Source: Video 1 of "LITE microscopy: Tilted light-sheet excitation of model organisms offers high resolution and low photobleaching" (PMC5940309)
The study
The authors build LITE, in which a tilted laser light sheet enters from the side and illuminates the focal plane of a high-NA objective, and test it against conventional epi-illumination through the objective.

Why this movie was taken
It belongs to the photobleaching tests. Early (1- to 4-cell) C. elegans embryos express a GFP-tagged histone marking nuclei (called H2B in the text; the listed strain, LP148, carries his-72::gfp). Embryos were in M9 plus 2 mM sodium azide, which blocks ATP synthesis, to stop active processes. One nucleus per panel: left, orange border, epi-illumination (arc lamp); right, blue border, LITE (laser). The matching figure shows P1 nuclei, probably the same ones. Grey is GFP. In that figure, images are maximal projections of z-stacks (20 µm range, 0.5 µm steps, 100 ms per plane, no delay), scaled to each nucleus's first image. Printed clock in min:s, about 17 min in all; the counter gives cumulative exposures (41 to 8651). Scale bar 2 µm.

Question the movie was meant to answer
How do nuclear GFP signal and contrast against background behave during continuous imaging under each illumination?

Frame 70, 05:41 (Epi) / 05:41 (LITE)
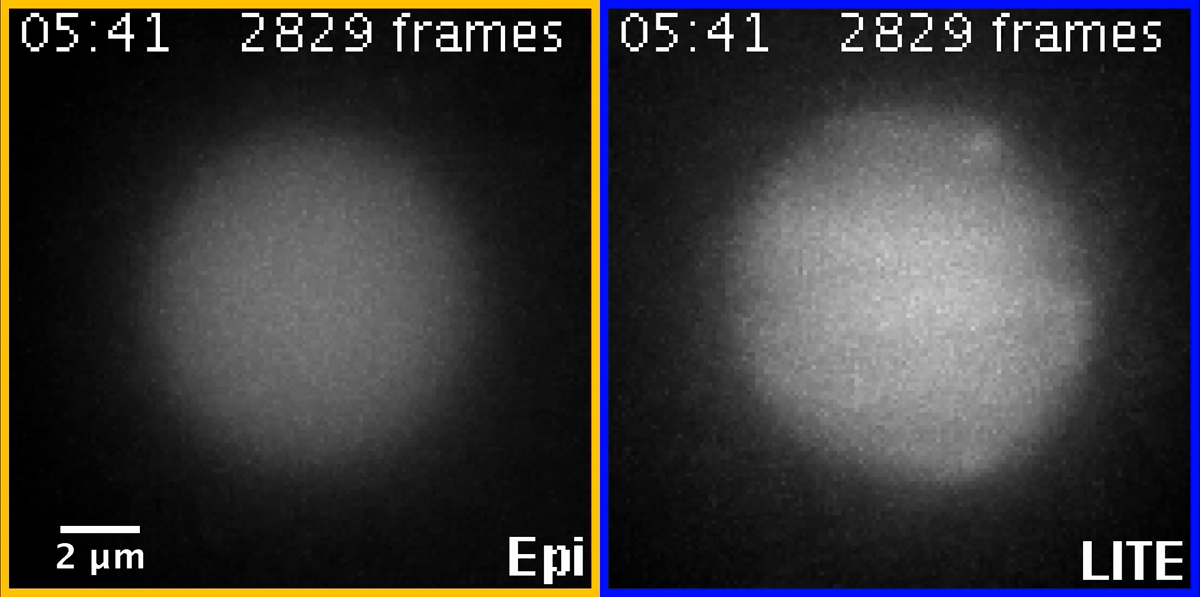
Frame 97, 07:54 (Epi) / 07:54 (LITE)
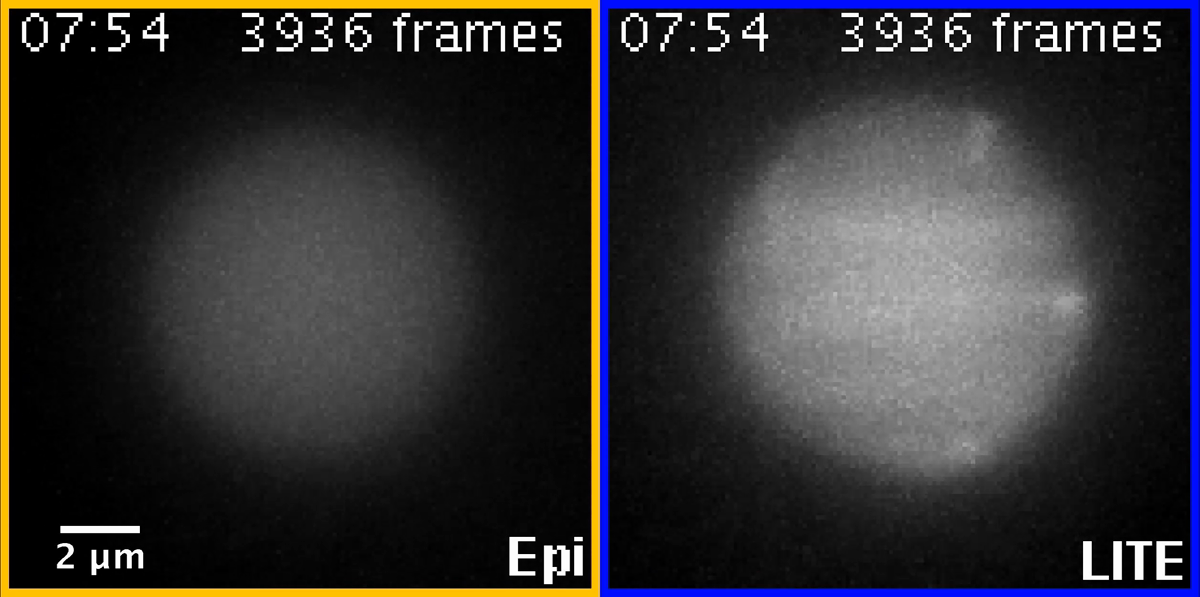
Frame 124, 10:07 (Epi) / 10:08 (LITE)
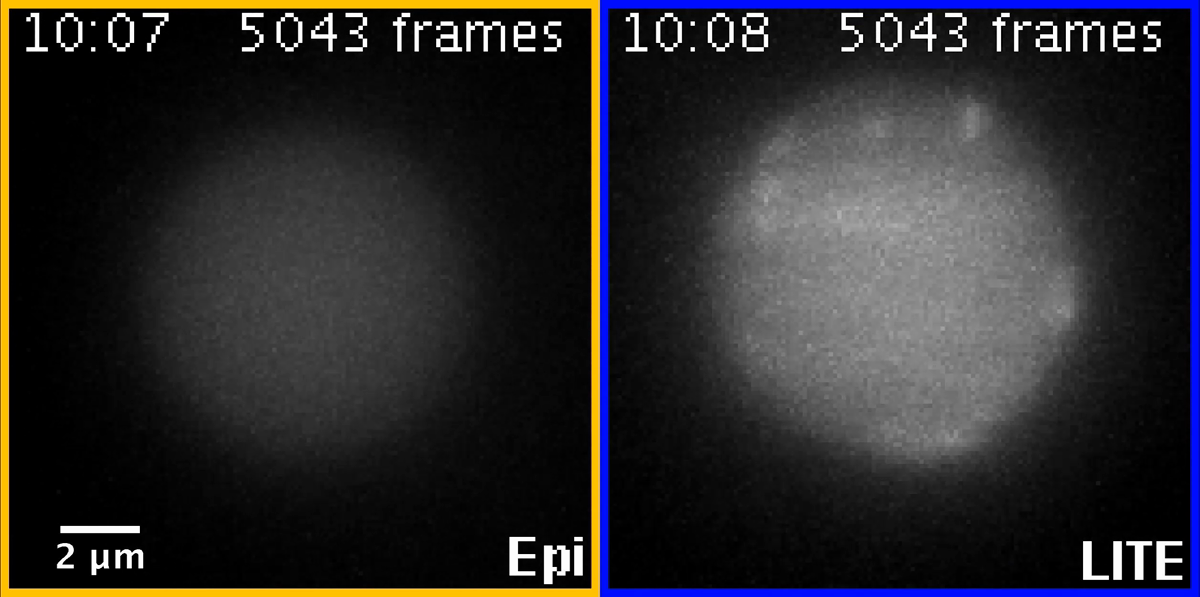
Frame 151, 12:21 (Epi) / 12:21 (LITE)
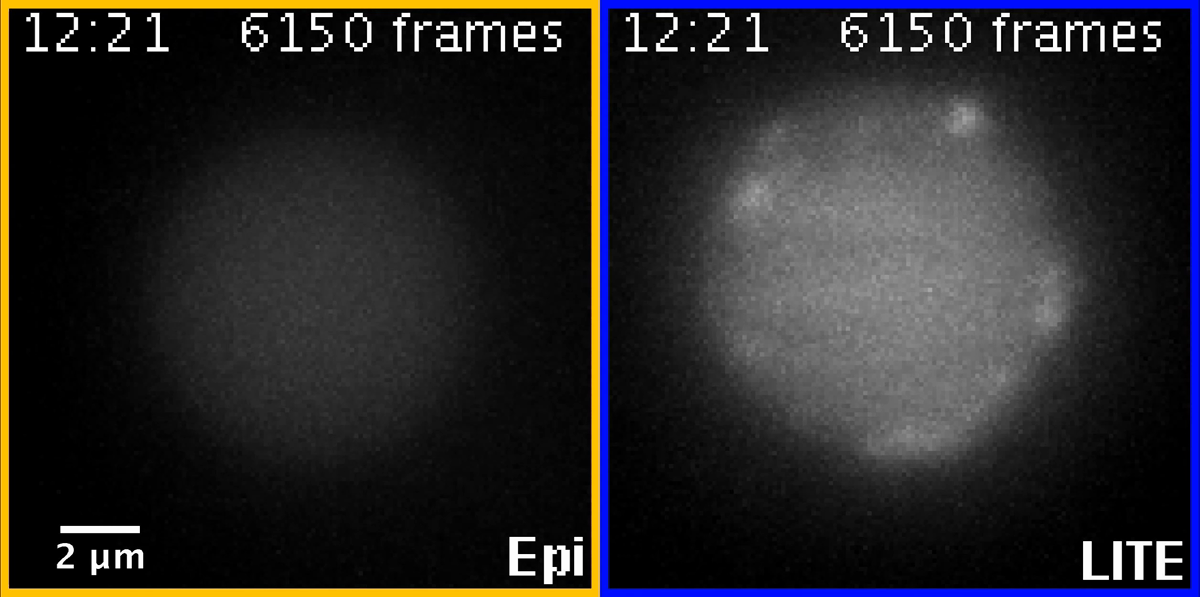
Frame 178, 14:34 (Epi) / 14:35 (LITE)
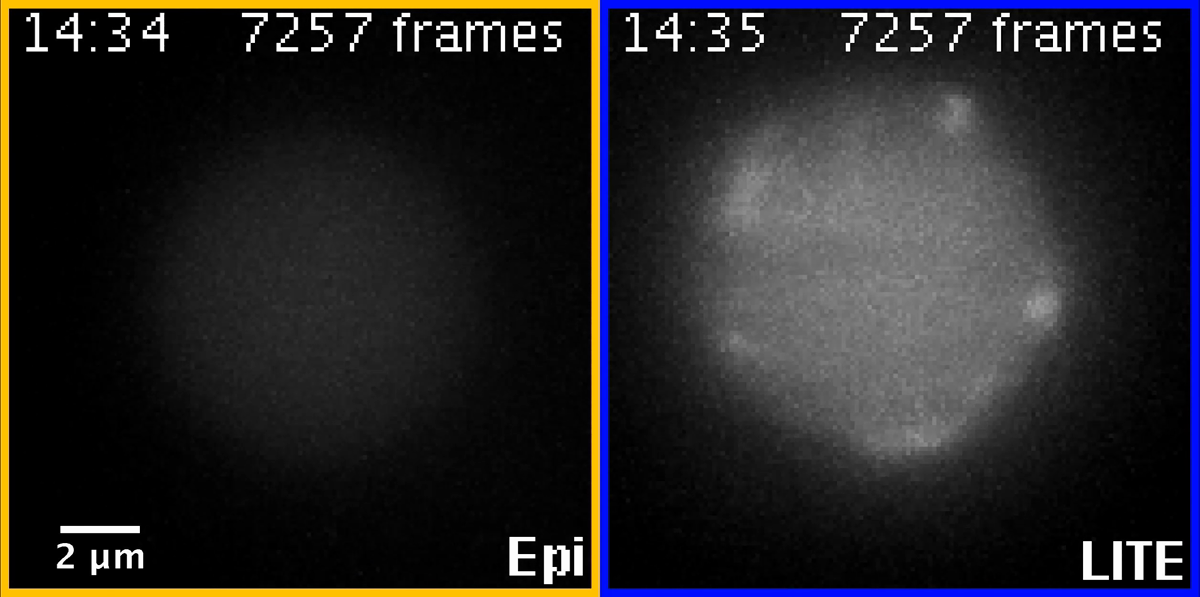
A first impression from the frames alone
Histone-rich foci emerge one by one at the nuclear envelope in an azide-treated nucleus. Seen: one HIS-72::GFP spot appears at about 03:42-03:57. More rim sites follow from about 06:45 to 12:06, and five hold position to the end. Several gain contrast while the nucleus as a whole dims, which bleaching of a uniform pool would not produce. Known: energy or oxygen loss can compact chromatin in other cells and in C. elegans embryos (cited in earlier notes). Inference: chromatin compacts or docks at the rim within minutes. Stalled prophase, light damage, or drift relative to the sheet could also explain it. The background describes a bleaching test and does not mention this.

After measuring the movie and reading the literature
Histone spots form along an azide-treated nucleus's edge
In the one azide-treated worm embryo nucleus filmed under a light sheet, five patches of tagged histone stand out one after another at the nuclear edge over about ten minutes while the rest of the nucleus fades; this resembles the known gathering of chromatin at the nuclear edge in oxygen-starved worm embryos, but the cause was not tested.

What is missing comes first. There is one azide-treated LITE nucleus, with no untreated or sparsely lit nucleus, no DNA or envelope marker and no z planes. Cause and mechanism are therefore untested.

In that nucleus the first reader's observation holds as a gain in contrast. Five of five sites start like the rest of the nucleus, at 0.92-0.98 of the local interior, and end at 1.18-1.45. They emerge in order: top near frame 45, right and bottom near 88-91, upper-left near 102, lower-left near 148. Lower-left is weak, since the brightest non-site point late on reaches 1.17. Order and timing depend somewhat on method: when the moving edge is followed, upper-left is slightly bright by frame 45 and the top later.

Absolute brightening is narrower. Between frames 30-60 and 140-170 the top site gains 20% and the right 4%, while upper-left loses 3%; similar non-site points lose about 22%, and none keeps up with these three sites. Bottom and lower-left do no better than the upper tail of ordinary points. Following the edge, no site ends brighter than it began. Slow-bleaching spots hidden early under a brighter projection thus remain possible for some sites: a constant spot would be hidden at four of five, though the top would show, and spots that bleach like their surroundings would show early. Focus drift is unlikely, because site-free edge width barely changes. The LITE nucleus also looks wider and flatter with time, which the epi nucleus does not, and this is unexplained.

The best reading, at about 52%, is chromatin gathering near the edge under energy stress. The nearest known work, PMC1343549, shows condensed chromatin and membrane-near prophase chromosomes in C. elegans embryos after 30 minutes of anoxia, and membrane-near interphase chromatin later. In HeLa cells azide with 2-deoxyglucose compacts chromatin within 10 minutes. Light damage, slow-bleaching spots and stalled prophase remain. The epi nucleus cannot exclude light damage, as injected spots of 20% barely show there.

Fig. 4A and Fig. S4 picture the spots, but the passages and supplement read do not mention them. Two other movies opened do not test the effect.

What is left as new is small: a live, site-by-site course over minutes, under azide, in one nucleus. Sparse imaging of stage-matched embryos with and without azide, with DNA and lamin markers, would decide it.

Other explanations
1. Light damage from continuous LITE exposure, alone or with azide: about 17%. For: dose and time rise together. Against: Epi shows no foci, but Epi is too insensitive: an injected spot of +20% reaches only 0.92-1.04 and +40% 1.00-1.17. The paper saw no phototoxicity in other samples. 
2. Existing spots that bleach slowly, uncovered as the projection dims: about 14%. For: 2 of 5 sites show no absolute gain; the edge as a whole loses less than the centre; a maximum-rule test with constant intensity hides 4 of 5 early. Against: the same test leaves the top at 1.14; spots only 1.3 times brighter early would show at 4 of 5, 1.6 times at 5 of 5; the top rises absolutely. 
3. Stalled or continuing prophase condensation: about 11%. For: large P1 nucleus, anoxic prophase chromosomes lie at the membrane. Against: no separate chromosomes seen inside over 17 min. Stage untested. 
4. Sheet, focus or nuclear shape change: about 4%. For: radius and profile change in LITE only. Against: site-free edge width 41 to 38 px; late images blurred at sigma 15 keep 1.10-1.15 at the top. Expansion alone does not explain the top, since non-site points of the same or larger radius lose signal. 
5. Autofluorescent or cytoplasmic granules: about 2%, untested for want of another channel.

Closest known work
Nearest, opened: PMC1343549, C. elegans embryos after anoxia: condensed interphase chromatin and prophase chromosomes near the nuclear membrane at 30 min, interphase chromatin near the membrane with longer exposure. Same organism and similar end state; anoxia not azide, changes seen in fixed embryos. Left as new: a live, site-by-site, minute-scale course under azide, in one nucleus. 
PMC3694102 (opened): HeLa H2B-GFP, azide plus 2-deoxyglucose, compaction within 10 min; different cells, no site-by-site edge course in the passages read. 
PMC4635527 (opened): oxygen and nutrient deprivation for 1 h, condensed chromatin under the envelope; mammalian cells. 
PMC5473868 (opened): locus positions fit a random distribution until the 8-cell stage, so edge gathering is not normally expected; no azide. 
PMC3046480 (not opened, abstract): discontinuous LEM-2 contacts of chromosome arms, a possible basis for separate sites. 
Ten searches found no report of such foci in azide-treated live embryos; a paper on NPP-16 in anoxia-induced prophase arrest was sought and not found.

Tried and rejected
All-angle edge width suggested sharpening (51.5 to 39 px); without the site sectors it nearly vanished (41 to 38). Gaussian fits often hit the width limit and gave amplitude before spots were visible, so they were not used for onsets. My first draft said top and right both clearly gained signal; against non-site points and with edge following only the top does, and right is +4%. Epi was rejected as a negative control. Nuclear swelling is not claimed. Videos 3 and 7 do not test the effect.

